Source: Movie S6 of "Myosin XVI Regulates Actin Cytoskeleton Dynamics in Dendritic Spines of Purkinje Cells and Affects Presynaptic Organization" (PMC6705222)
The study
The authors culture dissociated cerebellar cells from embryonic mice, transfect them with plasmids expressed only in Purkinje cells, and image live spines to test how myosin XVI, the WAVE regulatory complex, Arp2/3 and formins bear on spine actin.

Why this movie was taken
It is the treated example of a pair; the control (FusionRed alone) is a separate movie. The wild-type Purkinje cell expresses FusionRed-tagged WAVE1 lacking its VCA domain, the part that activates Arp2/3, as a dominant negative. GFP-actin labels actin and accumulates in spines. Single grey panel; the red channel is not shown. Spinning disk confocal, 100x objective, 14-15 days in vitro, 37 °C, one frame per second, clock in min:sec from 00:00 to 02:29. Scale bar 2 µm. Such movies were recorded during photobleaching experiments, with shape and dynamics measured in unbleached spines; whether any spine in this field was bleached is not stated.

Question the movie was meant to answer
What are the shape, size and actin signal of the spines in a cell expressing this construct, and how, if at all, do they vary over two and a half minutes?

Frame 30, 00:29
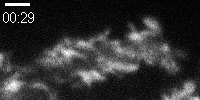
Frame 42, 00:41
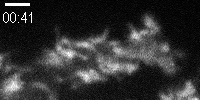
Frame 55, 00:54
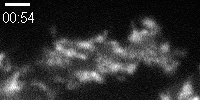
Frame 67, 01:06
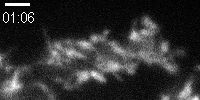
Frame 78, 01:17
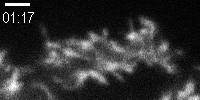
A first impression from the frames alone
The filopodium-like process travels sideways along the spine margin, then stops at the corner where an earlier process stood. Seen: the hair first appears around 00:31-00:34 part-way along the upper margin. Its visible root then lies progressively further outward at 00:41, 00:54 and 01:03, a shift of roughly 1 µm or more in about 30 s. After that it stays rooted at the outer corner and only pivots, lengthens or fades. The process present at 00:00 also arose near this corner. The notes record individual shifts but not this travel-then-anchor pattern. Established: filopodia can drift sideways when the actin network around their base flows or expands. Inference: the spine edge may carry the bundle outward until it reaches a fixed site, such as an adhesion or a point of high curvature. The outer actin strand and focus rearrange beneath the root during the travel, which fits a moving base network.

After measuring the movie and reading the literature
Fine actin hair slides along spine, then parks
In one movie of a nerve cell expressing a blocker of branched-actin assembly, one hair-like actin process slid about 1.5 micrometres along the edge of a spine cluster in half a minute, then kept its base nearly fixed while its free end swung.

One hair of three tracked, in one cell, does what the first reader described. No second cell with this construct was available, and no membrane, adhesion or neighbour label exists, so the movement is established but its cause is not.

The cell expresses a WAVE1 fragment that cannot activate Arp2/3, and its spines form a large irregular cluster with fine actin hairs. Kymographs at several heights show one unbroken trace moving outward. At a fixed height the hair moves 1.6 µm in 32 s; its root moves 1.3 µm at nearly constant tilt, so it translates rather than pivots. Every frame from 31 to 64 holds a single hair peak with intermediate positions, and the root tracker passed synthetic tests. The field is stable; the other two hairs stay within 0.33 µm net over any 30 s.

The hair then parks. From frame 64 to the end the root varies by 0.10 µm (SD) while the tip swings over 1.6 µm, with small shifts of the shaft around frames 96-108. The match with the earlier process is loose: it stood about 0.4-0.5 µm away, and the corner was absent in between.

The reader's mechanism is partly supported. Resolvable actin beneath the hair moved no more than 1.6 px while the hair moved 20, and the same method recovered an imposed 16 px motion, so bulk flow did not carry it. The thin dim margin did advance, within about 1-5 s of the hair, and bright actin followed after 7-15 s. I do not claim that the hair leads: it leans outward, part of the lag is geometry, and the root defined by brightness moves with the bright edge. The test of tilt against speed is too small to help, and the speed is lower than in fibroblasts. A fold cut by the confocal plane or an unseen contact remains possible.

The paper shows this field in Figure 6H without marking hairs and plots spine shape, area and fluctuation; Figure 7 does likewise for inhibitors. It reports reduced fluctuation with this construct, so this event should not be read as greater spine dynamics. The control field has no clear long hair, which leaves a construct effect untested.

Sideways drift of tilted filopodia is known; the nearest paper opened is PMC7296148, with PMC2910478 for stationary and lateral modes and PMC9895827 for recurrence at one spine site. What is left is a single new instance on a Purkinje spine cluster, in a limited search.

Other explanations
1. Edge or fold of a ruffling sheet cut by one confocal plane, not a bundle: about 15%. For: dim margin moves with it, and the first hair collapses like a flap in fr 8-14. Against: narrow, free tip for 2 min. Needs z-stack and membrane marker.
2. Contact with an unlabelled axon or glial process drags the tip and later holds the base: about 15%. Only Purkinje cells are labelled. Against: the tip swings freely after parking.
3. Bulk flow of the resolvable actin below carries the root: about 7%. Against: ≤1.6 px versus 20 px, with a working positive control. Flow in a layer too thin or dim to resolve is not excluded.
4. Pre-existing sharp corner or adhesion catches the hair: about 5% for a visible corner (none there in about fr 16-58); a hidden adhesion cannot be told.
5. Two hairs, replacement: under 3%. Stage drift or splice: under 1%.

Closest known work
Nearest opened: PMC7296148: filopodia-like actin bundles drift sideways along fibroblast edges at 0.12-0.16 µm/s, speed about retrograde flow x tan(tilt); cites Oldenbourg 2000 for growth cones. Same: sideways translation of tilted bundles. Differs: lamellipodia, faster, no parking on a spine. What is left as new: the behaviour on a Purkinje spine cluster, one event.
PMC2910478 (opened): stationary and laterally moving filopodia in migrating cells; focal complexes may anchor them. Same: two modes. Differs: not neurons or spines.
PMC9895827 (opened passages; review citing Zaccard 2020): spinules recur at the same spine-head location. Same: recurrence near one place. Differs: passages read describe no sliding root.
Abstract only: PMC5651867 (myosin X clusters move laterally before filopodia form); PMC3656002 (spine head protrusions after chemical LTP); PMC7882613 (Arp2/3 loss and filopodia).

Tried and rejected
'The hair leads the body' as a firm claim: weakened, since the lag depends on threshold (1-15 s) and part is geometric. First patch correlation without positive control (-3.6 px for the strand over fr 31-67, with reference regions moving 1-2 px) replaced by a controlled run. Margin-following kymograph: margin detector jumps, qualitative only. Tilt-velocity test: too few independent samples. Automatic hair counts (1.9 per frame main, 0.17 control) include crop-edge detections in both and one field each: not evidence for a construct effect. Whether hair 1 becomes hair 2 through fr 14-30: no separable structure, cannot tell. Searches for sliding spine or dendritic filopodia found no direct match.

